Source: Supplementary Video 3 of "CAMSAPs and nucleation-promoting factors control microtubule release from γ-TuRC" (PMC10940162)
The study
The authors rebuild microtubule nucleation from purified proteins on glass, without cells, to learn how proteins that act at microtubule minus ends work together. The gamma-tubulin ring complex (γ-TuRC) is the main microtubule nucleator; CAMSAPs are proteins that recognise free minus ends.

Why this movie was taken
It films nucleation with CAMSAP3 present. Complexes purified from human HEK293T cells through GFP-tagged GCP3 (yellow; complete and partial rings) are held on the coverslip by an anti-GFP nanobody. The solution contains 25 µM porcine brain tubulin, of which 0.5 µM is rhodamine-labelled (cyan, microtubules), 80 mM KCl and 5 nM mouse CAMSAP3 labelled with Alexa Fluor 647 (magenta). Single merged panel, TIRF microscopy, 30 °C, one frame every 20 s for 10 min (31 frames; clock printed in min). Scale bar 2 µm. A white arrow added by the authors marks one yellow spot to follow.

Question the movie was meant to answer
Does CAMSAP3 associate with microtubules at the immobilised complexes, and if so where, when, and what do the microtubule ends there do over time?

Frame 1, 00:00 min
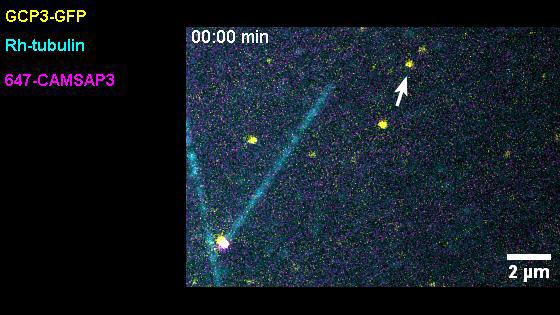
Purified γ-tubulin ring complexes, tethered to the glass through GFP-tagged GCP3, serve here as templates on which αβ-tubulin can assemble. From other work, a complete ring presents γ-tubulins that match the microtubule's protofilaments. It starts the polymer and stays on as a minus-end cap, while the plus end grows outward. CAMSAPs recognise exposed minus ends, so a fully capped end should leave CAMSAP3 little to bind. The experiment asks whether CAMSAP3 can nonetheless gain access at the complex, and whether the minus end then stays anchored or is freed. Partial rings in the preparation could matter, since they might cap incompletely.

Assembly has already begun at clock zero: a microtubule roughly 9 µm long extends from one GCP3 spot, where CAMSAP3 is already concentrated, with none clearly visible along the lattice. This fits CAMSAP3 at a minus end beside its nucleator, but its arrival was not filmed, and a second microtubule passes so close that it could contribute. That second polymer's origin is unclear. The other GCP3 complexes, including the arrowed one, carry neither a visible microtubule nor CAMSAP3. So CAMSAP3 does not detectably accumulate on these idle complexes, which suggests that it needs a microtubule there. The arrowed complex can test that order.

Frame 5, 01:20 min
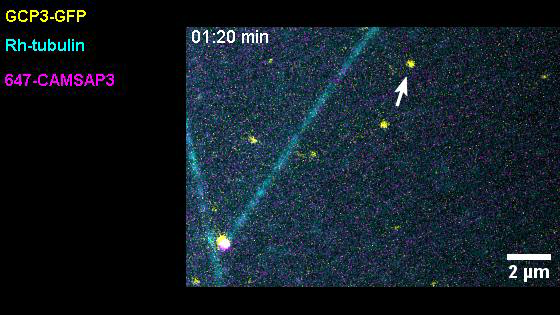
The microtubule anchored at the GCP3 spot is growing from its far end, which is therefore very probably the plus end. That tip advances by roughly 3 µm or more within 40 s, then leaves the field, so its later behaviour cannot be followed. The near end stays at the same GCP3 spot throughout, which argues against the whole polymer sliding outward and favours tubulin adding at the free tip.

CAMSAP3 remains a compact cluster at the base and does not accumulate at the advancing tip while it is in view, nor clearly along the new lattice. This strengthens the case that it recognises the minus end. In other reconstitutions, CAMSAP3 is left on lattice built by a growing minus end. No such stretch spreads here, so any minus-end growth is too small to resolve, and the end has not visibly been released.

The arrowed complex still has no microtubule or CAMSAP3, consistent with an idle complex recruiting little CAMSAP3.

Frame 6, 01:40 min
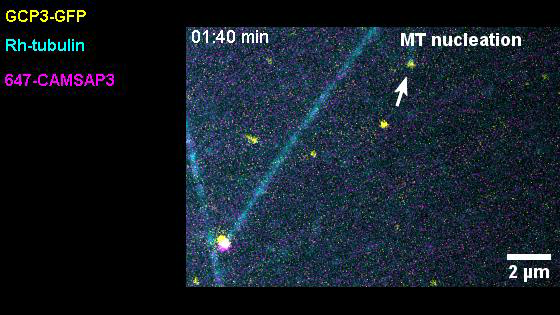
The arrowed complex has probably just started a microtubule. A faint tubulin signal now leads away from its GCP3 spot, where none was evident 20 s earlier, and the authors mark this as nucleation. The stub is visible for just under 1 µm before their caption hides the rest. That length fits one frame interval at the plus-end growth rate seen on the other polymer. Its origin at the tethered complex favours templated assembly over a chance landing, though one faint frame cannot exclude the latter.

CAMSAP3 is not detectably enriched at this new base. Tubulin assembly therefore precedes any visible CAMSAP3 accumulation here, supporting the idea that CAMSAP3 is not needed beforehand as a stable platform, although a few molecules could escape detection. The γ-tubulin ring probably still covers most of the young minus end. The older anchored microtubule keeps its compact CAMSAP3 cluster at its GCP3 spot, with no visible release.

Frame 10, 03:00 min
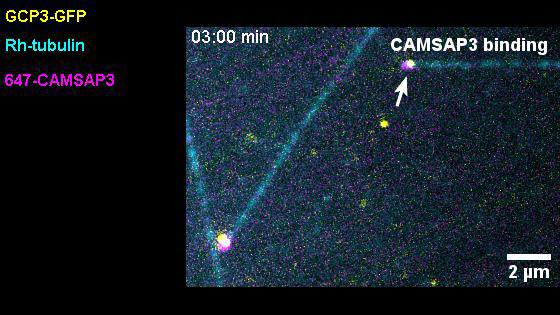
The arrowed complex has now built a microtubule and recruited CAMSAP3 only afterwards. The polymer lengthens to about 2.4, 4 and 5 µm in successive frames, then exits the field, while its base stays at the GCP3 spot. This steady growth from a fixed base makes templated nucleation more likely than chance landing. The first faint stub pointed another way, so the young polymer probably pivoted on its flexible tether, or that stub was not the same polymer.

CAMSAP3 first appears faintly at the base at 02:40, about a minute after nucleation, and is strong by 03:00. The γ-tubulin ring probably covers the minus end poorly or has begun to loosen, exposing sites that CAMSAP3 can bind. Part of the CAMSAP3 signal lies just beyond GCP3, opposite the main lattice. That could be a short minus-end extension, but the offset is near the resolution limit. The neighbouring idle complex stays CAMSAP3-free, and neither anchored microtubule has visibly detached.

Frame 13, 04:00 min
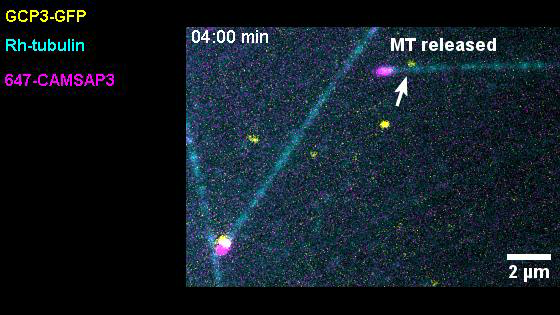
The arrowed microtubule has let go of its nucleator, and CAMSAP3 stays with the freed minus end. Through 03:40 the base still touches the GCP3 spot, with CAMSAP3 shifting slightly farther beyond it. By 04:00 the CAMSAP3 patch is centred about 1.2 µm away, while GCP3 remains on the glass beside the lattice. The polymer slid backward once untethered: bright and dim tubulin marks along its whole visible length shift together by about 0.9 µm within 20 s, and the freed end swings sideways by 0.2–0.3 µm. Minus-end growth cannot move older lattice, but the CAMSAP3 patch is also longer, and its outer tip moved 0.2–0.3 µm more than the marks, which probably is minus-end growth.

CAMSAP3 probably occupies exposed minus-end sites and weakens or replaces the γ-TuRC contact, though order alone does not prove cause. GCP3 here is faint, but little more so than in its earlier flicker, so this does not show subunit loss; none visibly travels with the end.

The older microtubule remains anchored, with its tubulin marks fixed, but its CAMSAP3 now protrudes about 0.2 µm farther past GCP3. This is probably slow minus-end growth past the complex.

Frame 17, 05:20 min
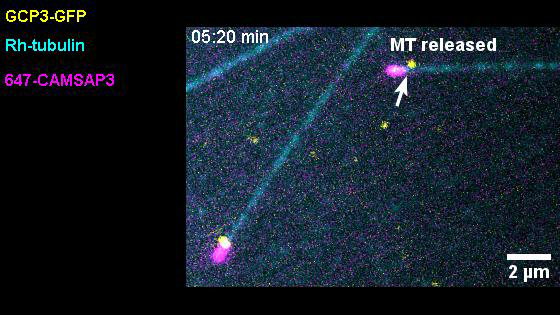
The freed microtubule now slides back toward its nucleator, with CAMSAP3 still holding its minus end. Tubulin marks along its lattice barely move until 04:40, then shift toward the plus end by about 0.3 µm in each of the next two intervals, bringing the centre of the CAMSAP3 patch back to roughly 0.7 µm from GCP3. The end also swings sideways, most strongly at 05:00. Such reversal fits thermal motion of a polymer no longer held at its base. Measured against these marks, the minus end itself grows outward by about 0.2 µm, so the longer CAMSAP3 patch probably reflects new lattice. GCP3 stays at the release site and brightens within its usual flicker.

At the older microtubule, CAMSAP3 extends steadily, by about 0.3–0.4 µm in 80 s, away from a fixed GCP3 spot while still overlapping it. The tubulin marks on this lattice do not move, so backward slippage is ruled out at this resolution and minus-end growth past the complex is the best explanation. The neighbouring polymer vanishes by 04:20 without taking this CAMSAP3, so the cluster belongs at the anchored base. A long polymer then appears at once elsewhere by 04:40, probably by landing from solution; it could be the same one. Idle complexes still recruit no visible CAMSAP3.

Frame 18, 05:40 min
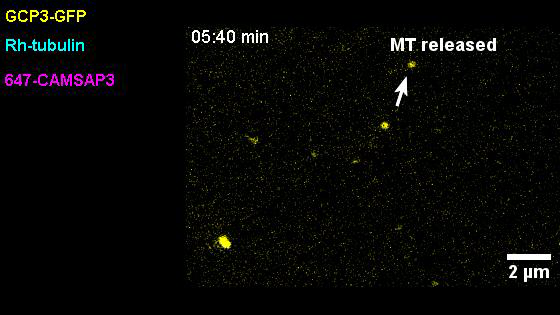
The microtubules and CAMSAP3 have probably not disappeared. The background haze of free tubulin and CAMSAP3 vanishes along with both polymers and both minus-end clusters in one frame, so those channels are missing here. Depolymerisation would leave that haze, or raise it, so this frame says nothing about lattice growth, CAMSAP3 binding or the freed polymer's position.

The GCP3 complexes remain tethered where they were, and without the overlapping signals their own distribution is clear. The arrowed complex still sits at its release site, and no comparable GCP3 spot lies where the freed, CAMSAP3-bound end was at 05:20. This supports the microtubule leaving its nucleator behind, though a few dim subunits could be missed. At the older base, GCP3 forms a bright, slightly elongated spot that does not extend into the region CAMSAP3 occupied beyond it. CAMSAP3 there was therefore probably on the microtubule end rather than on displaced ring material. The spot's brightness suggests several clustered complexes.

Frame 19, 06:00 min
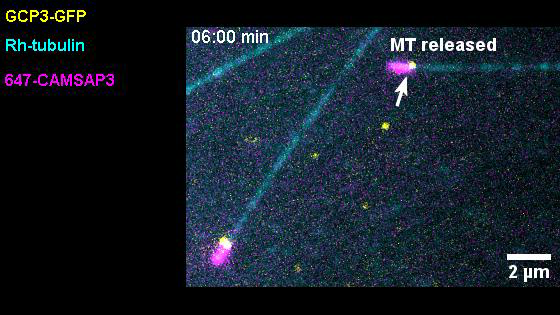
Both microtubules return with CAMSAP3 at their minus ends, confirming that the previous frame lacked those channels rather than showing disassembly. The freed polymer has slid all the way back to its old place on the nucleator. Its tubulin marks lie within about 0.05 µm of where they were while it was anchored, and its sideways offset is gone. The CAMSAP3 segment, now about 1.1 µm long, therefore begins at the arrowed GCP3 spot and extends beyond it, as expected if it marks lattice added at the minus end since about 03:00. The complex cannot be capping the true end, which now lies beyond it. Such an exact return could mean that the ring, or a nearby surface contact, has caught the lattice from its side, but one frame cannot separate this from a chance passage.

At the older base, CAMSAP3 now reaches about 1 µm past GCP3 while still overlapping its edge. It remains confined to this segment and absent from the older lattice, whose tubulin marks have not moved. This polymer is therefore still held, and CAMSAP3 is being retained on tubulin added at a slowly growing minus end.

The polymer that landed earlier still crosses the field with neither GCP3 nor CAMSAP3 visible along it. Idle complexes remain CAMSAP3-free.

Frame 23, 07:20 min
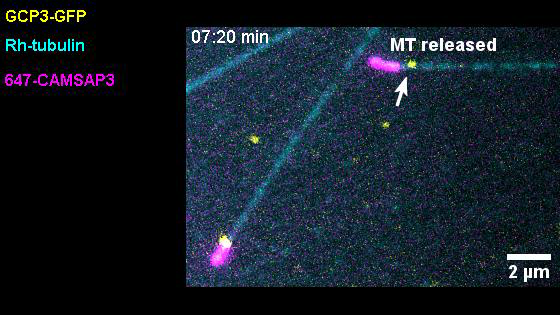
The freed microtubule has slid backward again while its CAMSAP3-bound minus end keeps growing. Through 06:40 its lattice stays exactly where it was when anchored, with CAMSAP3 abutting the arrowed complex, so something, perhaps the ring gripping its side, holds it for at least 40 s. Between 06:40 and 07:00 its tubulin marks jump back by about 0.4 µm and then nearly stop, leaving about 0.5 µm of CAMSAP3-poor lattice between patch and GCP3 at 07:20. The CAMSAP3 segment also lengthens from about 1.1 to 1.5 µm. Its inner boundary moves with the tubulin marks rather than spreading onto the older lattice, so CAMSAP3 probably stays on the segment added at the minus end. The slight bend in that segment fits an untethered end, and GCP3 again stays behind.

At the older base, CAMSAP3 still overlaps GCP3 and extends by only about 0.1 µm over these 80 s. Its lattice does not slide, so minus-end growth there has probably slowed without clearly stopping.

Idle complexes still attract no visible CAMSAP3.

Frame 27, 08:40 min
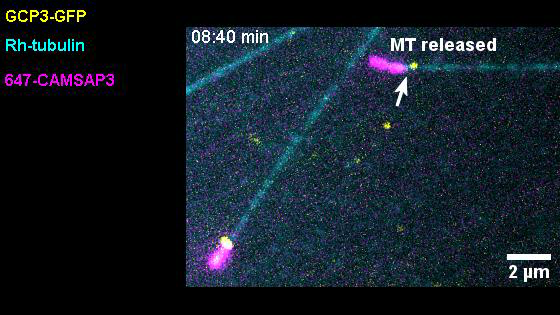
The freed microtubule has come to rest, while CAMSAP3 continues to occupy its minus end. Its tubulin marks slide forward by about 0.1 µm by 07:40 and then stay put, roughly 0.3 µm behind the position they held while anchored. The CAMSAP3 segment lengthens from about 1.5 to 1.7 µm over the same interval, mainly because its inner boundary moves with the lattice toward the arrowed GCP3 complex while minus-end growth keeps the outer tip in place. From 07:40 to 08:40 its length is constant, so this minus end has paused or grows too slowly to resolve. The back-and-forth sliding fitted an untethered polymer, but a full minute without movement suggests that it is now held again, perhaps by the glass or by the complex beside it; the movie cannot tell which.

At the older base, CAMSAP3 still overlaps GCP3 and extends by a further 0.2 µm or so, while the lattice marks stay fixed. That end therefore keeps growing slowly past its complex as the freed end pauses. Idle complexes still attract no visible CAMSAP3, and their GCP3 signal only flickers.

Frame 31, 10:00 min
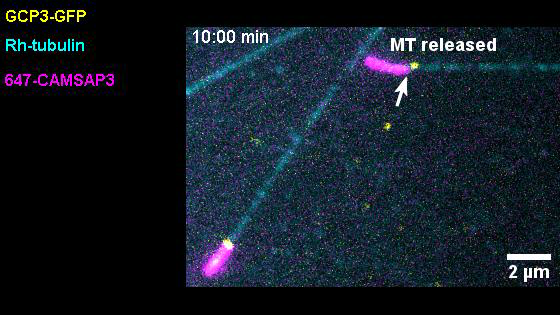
Both CAMSAP3-bound minus ends are growing slowly, the freed one again after its pause. At the older base, CAMSAP3 extends about 0.3 µm farther from GCP3 over these 80 s, while its inner edge still touches the complex. The tubulin marks on this lattice have not shifted detectably during the whole movie, so new minus-end lattice that retains CAMSAP3 is the best explanation. The rate, roughly 0.2 µm/min, is about twentyfold slower than the plus-end growth seen earlier. GCP3 now sits at the inner edge of this segment, perhaps gripping the lattice from its side, and no release is visible.

On the freed microtubule, the CAMSAP3 segment lengthens from about 1.7 to 2.1 µm, mostly outward, beside the arrowed complex it had left. Its lattice has stayed still since 07:40, so this too is probably minus-end growth and not sliding. In a γ-TuRC assay without CAMSAPs, anchored minus ends did not grow (PMC7280788), so growth past the complex is a departure from stable capping. The clearly idle complexes still attract no visible CAMSAP3. Together, the movie supports CAMSAP3 recognising minus ends after nucleation and staying there as they grow. It shows one release, which by itself cannot prove that CAMSAP3 caused it.

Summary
Tethered γ-TuRCs template microtubules. CAMSAP3 then accumulates at the minus end and stays on it, whether or not the end leaves its nucleator. At 00:00, one microtubule already extends from a CAMSAP3-positive GCP3 spot; its far, plus end grows quickly until it leaves the field. The arrowed complex is bare until a probable nucleation at 01:40. Its microtubule elongates from a fixed base, CAMSAP3 appears faintly at 02:40 and is strong by 03:00. By 04:00 the lattice has slid back about 0.9 µm from GCP3, carrying CAMSAP3 and leaving the complex on the glass. The freed polymer slides forward, sits in its original position from 06:00 to 06:40, slips back about 0.4 µm, and is still from 07:40. Its CAMSAP3 segment lengthens to about 2.1 µm by 10:00. At the older base, CAMSAP3 extends more than 1 µm beyond GCP3 by 10:00 but still touches it, while tubulin marks on that lattice never move. Slow minus-end growth (roughly 0.2 µm/min) that retains CAMSAP3 best explains both segments. The missing tubulin and CAMSAP3 signals at 05:40 are an acquisition gap, not disassembly.

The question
CAMSAP3 does associate with microtubules at the complexes, specifically at the minus end, and the movie shows this clearly. The order at the arrowed complex is also clear, though from one event: no CAMSAP3 at 00:00, probable nucleation at 01:40, binding at 02:40–03:00, and separation between 03:40 and 04:00. Later frames show CAMSAP3 staying with the freed end. Both ends probably grow slowly: tubulin marks separate this from sliding, which occurs only on the freed polymer. The older end grows past its complex without visible release. Without a no-CAMSAP3 comparison, the movie cannot show that CAMSAP3 causes release. In a companion recording (Supplementary Video 5), CAMSAP3 sits at an anchored base for about 8 min, with no minus-end growth according to the authors' caption, so its binding alone does not suffice.

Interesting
The older complex seems to keep contact while the minus end grows past it. γ-TuRC might grip the lattice sideways, or several clustered complexes might hold it; a surface contact elsewhere could also keep the lattice still. I am confident that the lattice is held, but not of how. GFP step-counting would test clustering, and a gentle flow would show where the polymer is attached.

The freed polymer returned to within about 0.05 µm of its anchored position for at least 40 s, then slipped again. The old nucleator may recapture lattice from its side, or the return may be chance followed by sticking to the glass. Confidence is low. Faster imaging of many released polymers would show whether they dwell at their nucleator more than elsewhere.

CAMSAP3 was undetected for about a minute after nucleation, and separation followed about a minute later. The ring may loosen before CAMSAP3 binds, or CAMSAP3 may wedge in and loosen it. The order is firm for this event; the mechanism is a guess. Measuring both delays across many complexes and CAMSAP3 concentrations, including zero, would help.

